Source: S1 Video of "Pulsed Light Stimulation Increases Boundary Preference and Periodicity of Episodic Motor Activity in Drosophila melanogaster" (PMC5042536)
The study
The authors compare white-eyed w1118 flies, with or without chronic pulsed light, and wild-type Canton S (CS) flies. They measure walking in a small arena and extracellular electrical activity in the brain of restrained flies.

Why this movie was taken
It shows the electrophysiology preparation, with the fly and its recording visible together. It is a screen capture of AxoScope software. The inset is a camera view of one adult wild-type CS fly (males were used in the study; no pulsed light treatment) held in a trimmed pipette tip, head exposed, thorax and abdomen inside. Wax under the head limits its movement. A glass electrode is in the middle brain and a reference Ag/AgCl wire in the thorax; neither is labelled on screen. The blue trace is extracellular potential (vertical axis mV, sampled at 1 kHz), drawn left to right; time bar 20 s. Elapsed time is printed at lower left, 0:00:02 to 0:04:58. No fluorescent marker; no spatial scale given.

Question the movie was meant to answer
What relation, if any, is there between the restrained fly's body movements and the electrical potential recorded in its brain?

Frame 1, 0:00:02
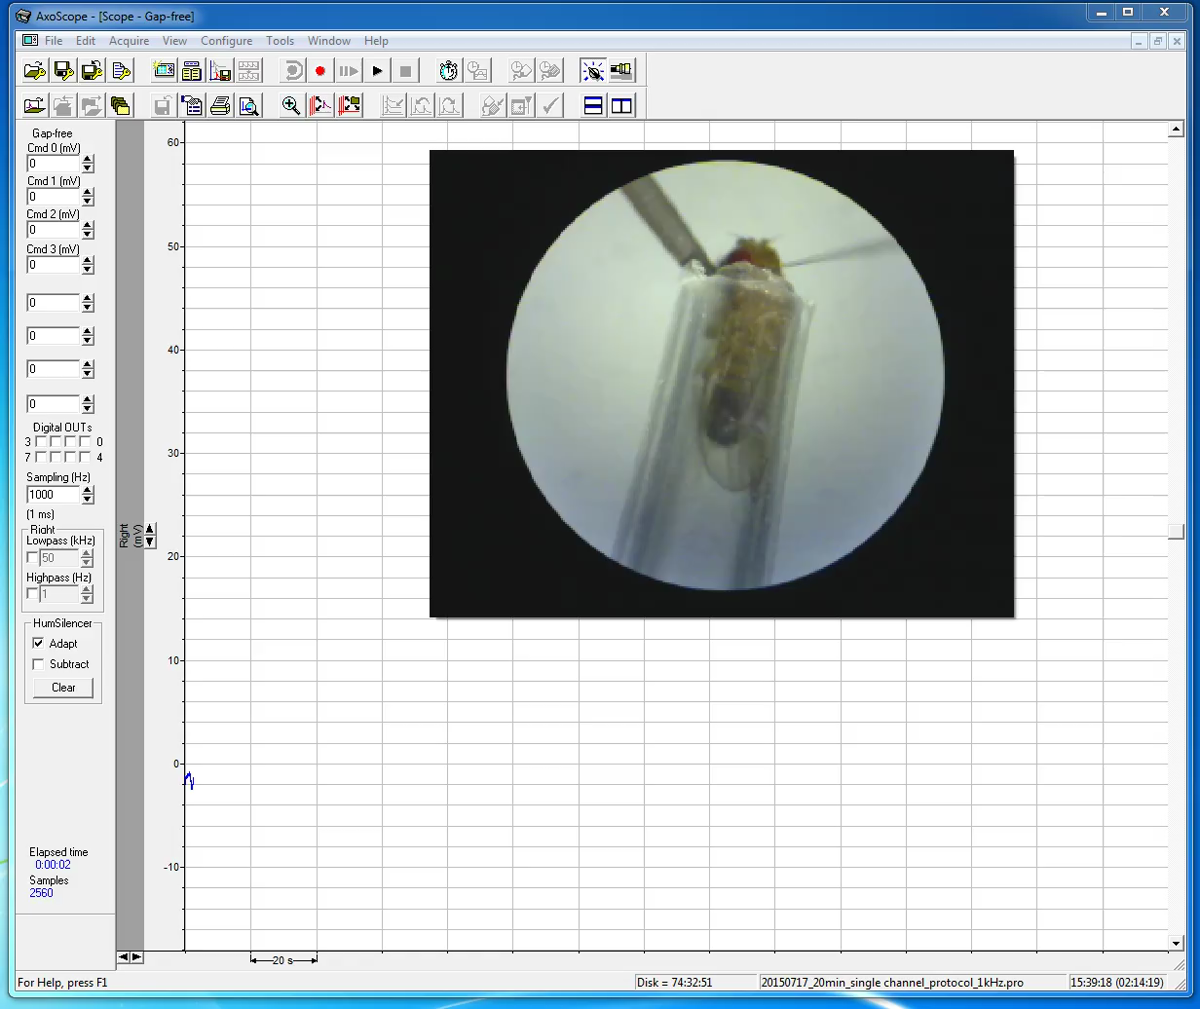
An awake-capable adult male Canton S fly is held so that its brain and body can be followed together. Its brain sends commands through descending neurons in the neck to the ventral nerve cord in the thorax, where motor circuits drive leg, wing and abdominal muscles; sensory signals from those parts ascend to the brain. The pipette encloses the thorax and abdomen, with the wings folded back, while the red-eyed head protrudes and wax limits its motion. The fly cannot walk away, but the tube may leave legs and abdomen some room to move.

The extracellular electrode does not report one neuron's membrane voltage. It sums currents from many cells near its tip, measured against the thoracic wire. Because that reference sits among large muscles, muscle potentials or a shifting electrode could also appear in the trace, so a deflection that coincides with movement would not by itself prove that the brain commanded it. The experiment asks whether the two coincide at all, and in what order.

The 2.56 s of potential on display lies about 1–2 mV below zero and wavers by a millivolt or two, too little to say whether it belongs to a resting or an active fly. One still frame cannot show whether the fly is moving.

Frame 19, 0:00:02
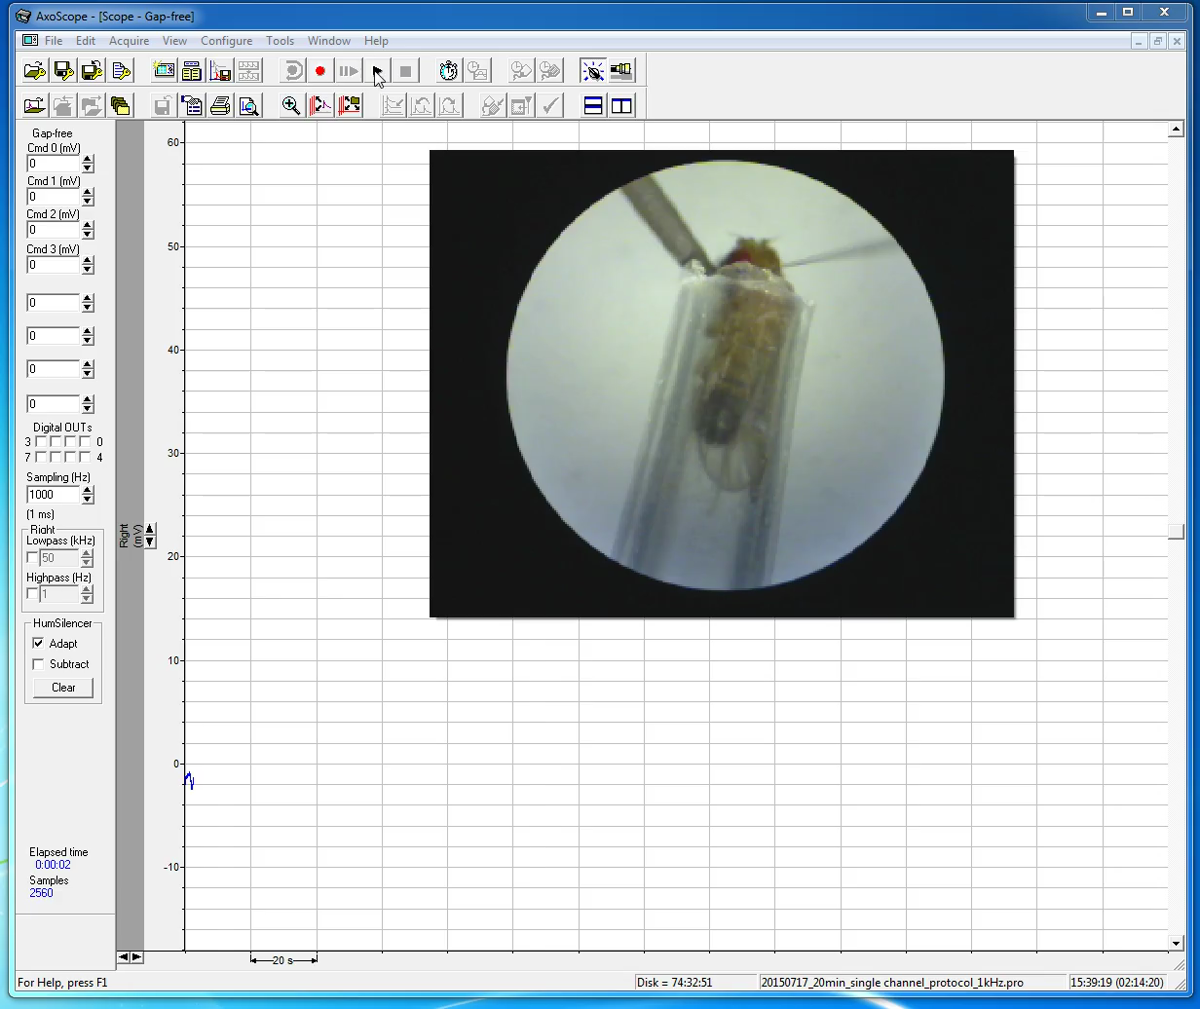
The fly is probably awake and moving its hind body inside the tube. Within about a second, the dark abdominal tip swings slightly to one side and draws a little toward the head, and the wing blades settle into a different position around it. The head stays fixed under its wax. Thin processes, probably hind-leg tips, show more clearly beyond the wings by the end. Abdominal muscles driven by motor neurons of the ventral nerve cord could produce this bend, or the legs could be pushing against the wall and carrying the abdomen along. The frames do not separate the two.

Whether the brain potential changed with this movement cannot be read yet: the displayed trace is still the same 2.56 s of data, although the computer clock has advanced by a second. The unchanged trace is therefore not evidence of a quiet brain.

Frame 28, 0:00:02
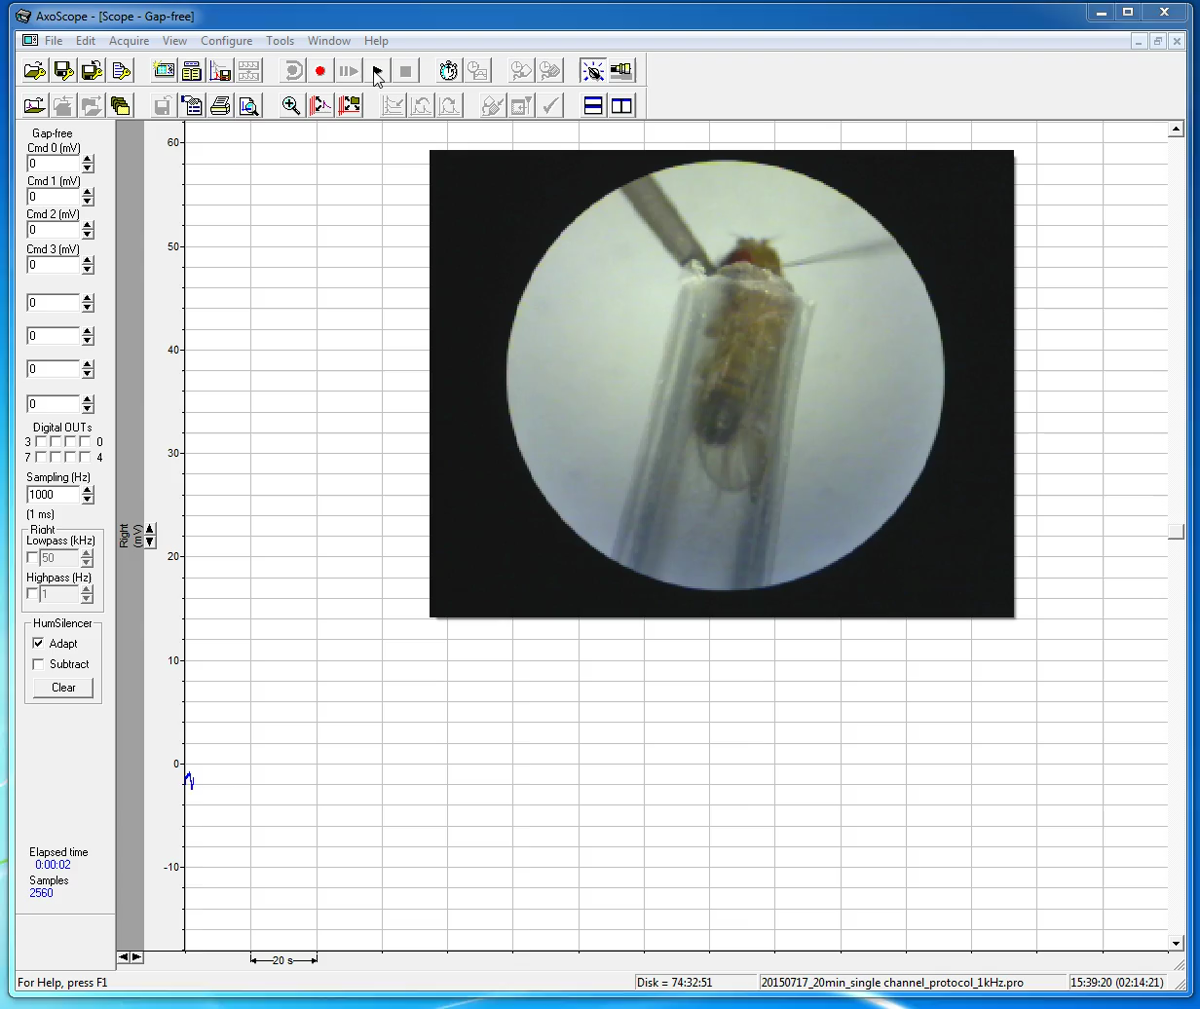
The fly has mostly stopped shifting its hind body. The abdominal tip, folded wings and probable hind-leg tips stay close to where the previous movement left them, and the head remains held in its wax. The bands on the abdomen look somewhat clearer, which could reflect a small roll or extension of the abdomen, but the change is too slight to separate from a change in image sharpness.

The earlier shift therefore looks like a brief adjustment rather than the start of sustained struggling. Muscle tone or contact with the tube wall could be holding the new posture, and the frames cannot tell which.

The brain recording still shows the same 2,560 samples, so this pause, like the movement before it, has no readable electrical counterpart yet. The relation between movement and brain potential remains untested.

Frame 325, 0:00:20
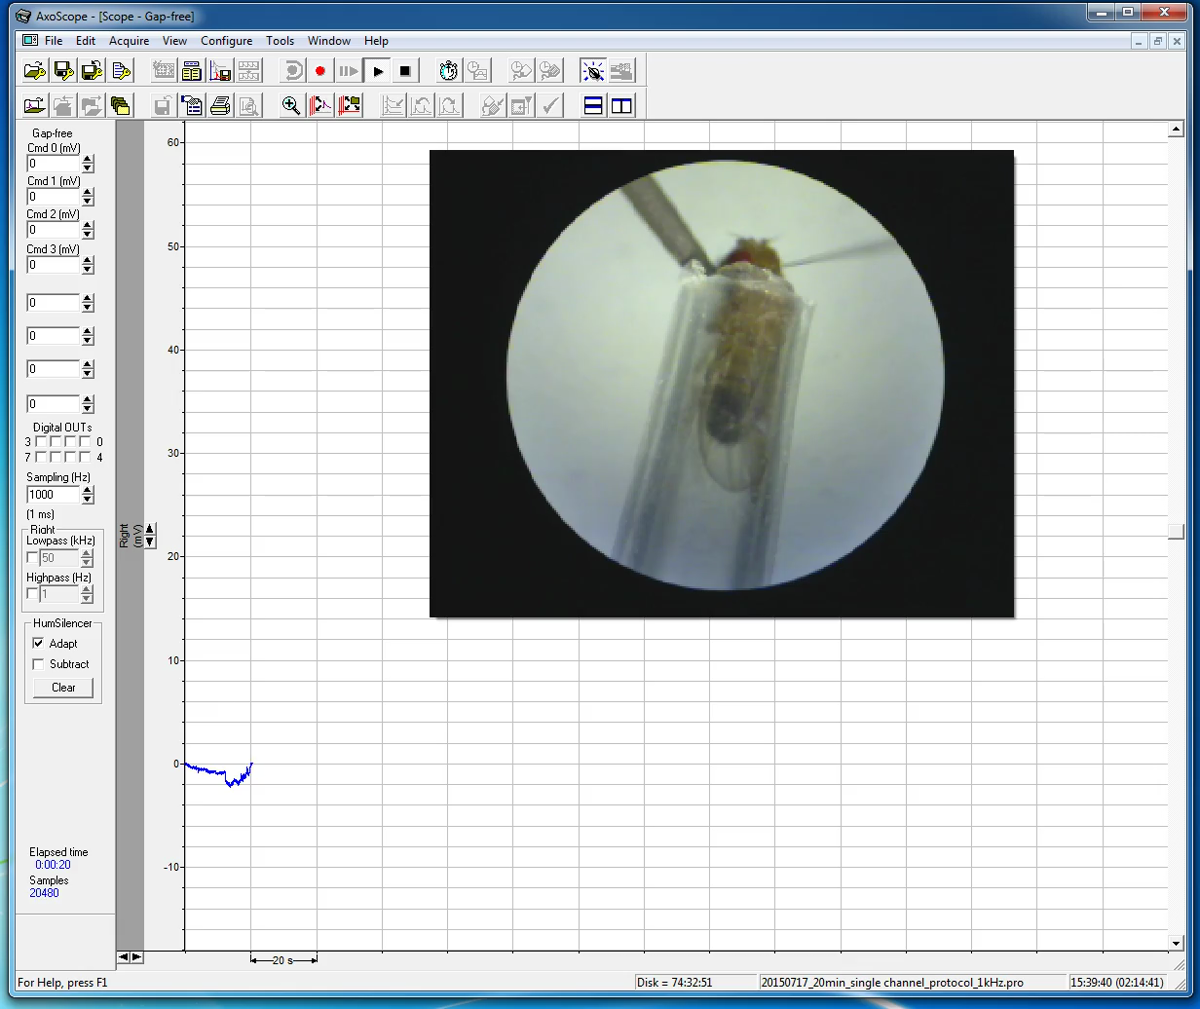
The fly's recorded potential goes from slow drift to irregular activity just as the animal starts to struggle. A new recording has begun: over about 11 s the potential slides smoothly from 0 to about −0.8 mV while abdomen, wings and legs keep still. Near 12 s it steps down to about −2 mV, and movement begins in the same view. The abdomen first straightens, by about 15 s bends sharply toward the tube wall with its bands exposed, and straightens again near 17 s. Movement continues until the potential has climbed jaggedly back to about 0 at 20 s. The head capsule stays fixed, but the antennae shift near 17–18 s, so head muscles take part.

The smooth slide could be electrode settling or a slow ionic change around the cells. The jagged part fits summed neural or muscle activity, though a moving electrode is possible too. Fall and first movement arise within about a second of each other, so their order cannot be told.

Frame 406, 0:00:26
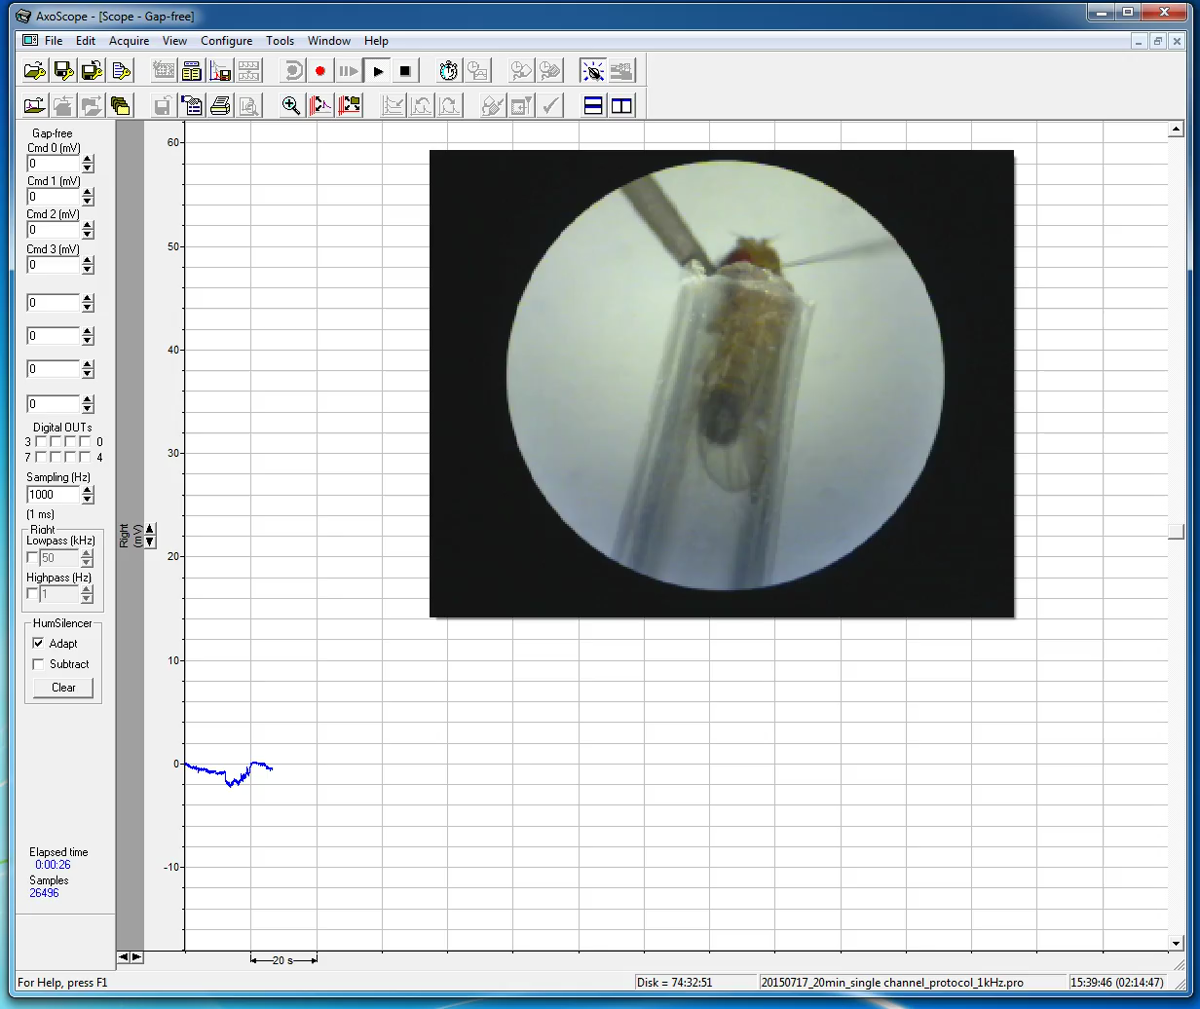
The fly settles into a quieter state, and the irregular electrical episode that began near 12 s ends. Its recorded potential completes the climb to about 0 mV, holds nearly flat for a few seconds, then sags smoothly to about −0.5 mV by 26 s. Over the same interval the head stays fixed, and the abdomen and wings largely keep their posture. The abdominal tip shifts slightly and looks rounder, perhaps from a small curl or roll, but this is barely larger than the frame-to-frame variation.

Calm trace and near-still body therefore go together here, which fits a link between the two but is only one brief example. The recovery to roughly the starting level makes a lasting electrode displacement less likely as the cause of the earlier dip. A temporary shift, summed neural activity or muscle potentials could each still explain it. The new sag resembles the initial slide, so it is probably slow drift rather than a movement-related discharge.

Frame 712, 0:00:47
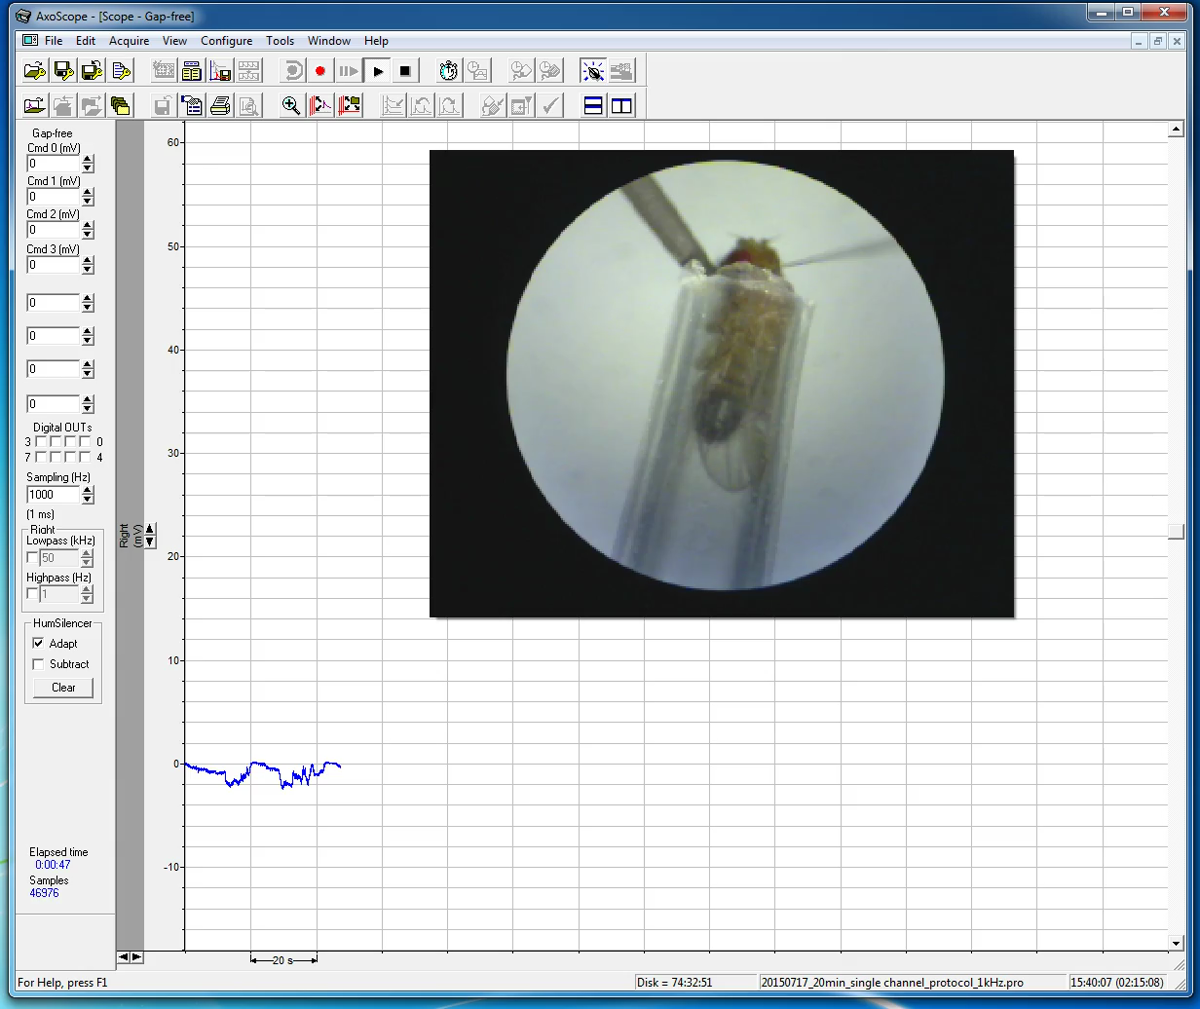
The fly enters a second bout of movement, and its brain potential again becomes irregular. Between about 28 and 29.5 s the potential falls from −0.5 to −2 mV, fluctuates by 1–2 mV and returns to about 0 at 42.5 s. Body movement begins in the same view as the fall and stops as the potential reaches 0: the abdomen straightens, swings toward the tube wall near 30 s, straightens by 36 s and bends again near 39–40 s. The head capsule stays fixed, but the antennae move repeatedly between 33 and 39 s, so the brain's own head motor output joins the bout. From 43 to 47 s the whole fly is still and the trace smooth.

This repeat strengthens the association between movement and electrical activity. Bouts of motor drive, with sensory feedback from antennae, abdomen and legs, could produce both, but thoracic muscle potentials or tugging on either electrode remain possible, and the order of onset is unresolved. Holding a bent posture evidently does not require a sustained negative potential.

A smooth sag preceded both drops, so calling the last one probable drift was premature: it could belong to a recurring cycle.

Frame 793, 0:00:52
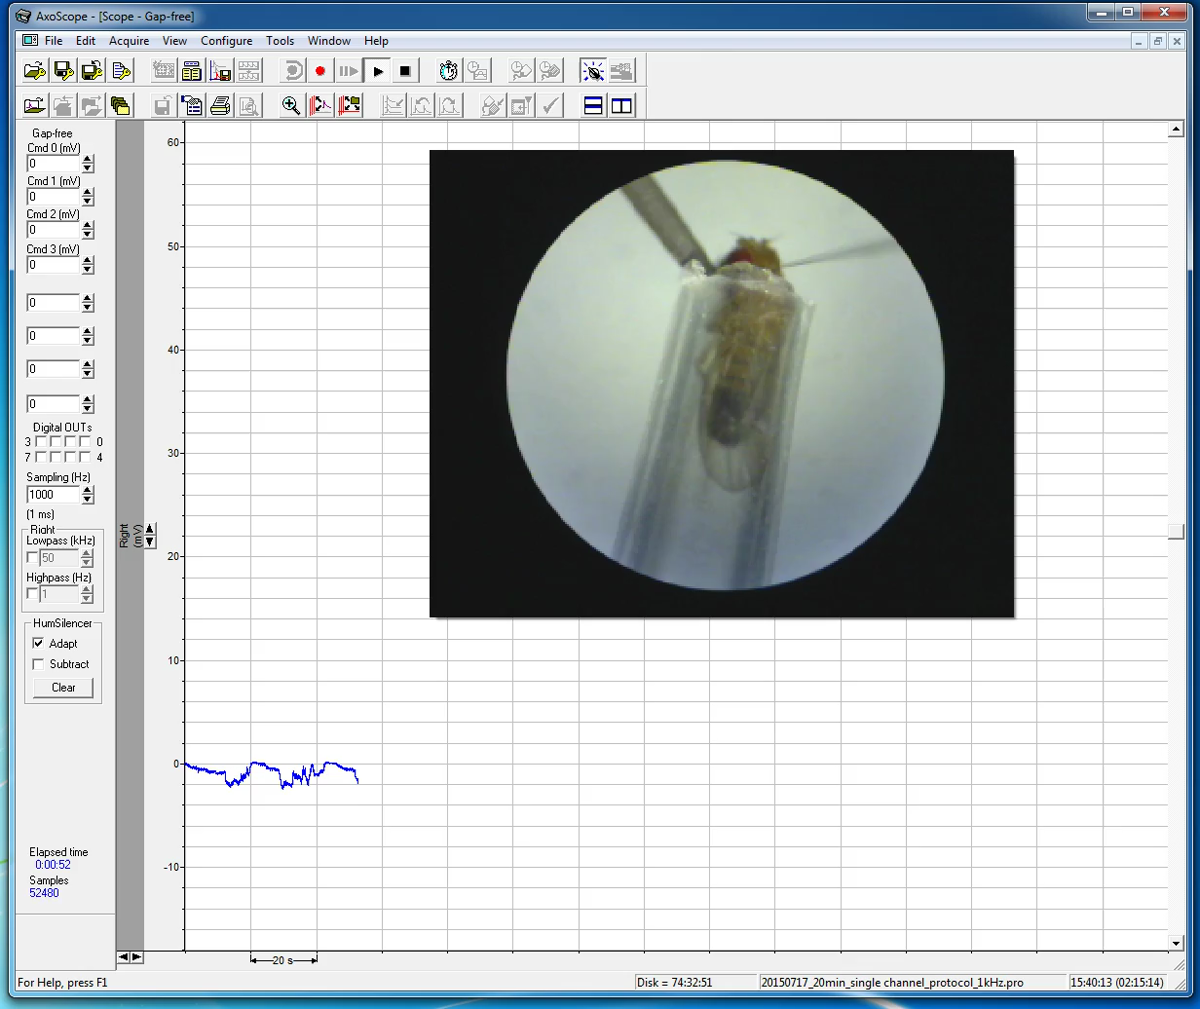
The fly abruptly starts a third bout of movement, and its brain potential begins to drop just before the body visibly moves. From 47 to about 51 s the abdomen holds its bent posture while the potential sags smoothly from 0 to somewhat below −0.5 mV. Just before 52 s it has dipped to about −1.3 mV with abdomen and legs still unchanged. In the next view, roughly half a second later, it is near −1.7 mV, the abdomen has straightened and lengthened with its tip back toward the body axis, and a leg shows at the flank; the head stays fixed.

This is the tightest pairing so far, and it gives a first hint that the electrical change leads the large movement. A lag of the camera picture behind the trace, early muscle effort too small to see, or thoracic muscle currents would look the same, but a tug from the large swing is an unlikely trigger.

The sag has now preceded all three drops, supporting a recurring cycle over simple drift. Here it develops with no visible movement, so gross body displacement probably does not cause it; slow ionic change or gradually shifting neural or muscle activity might.

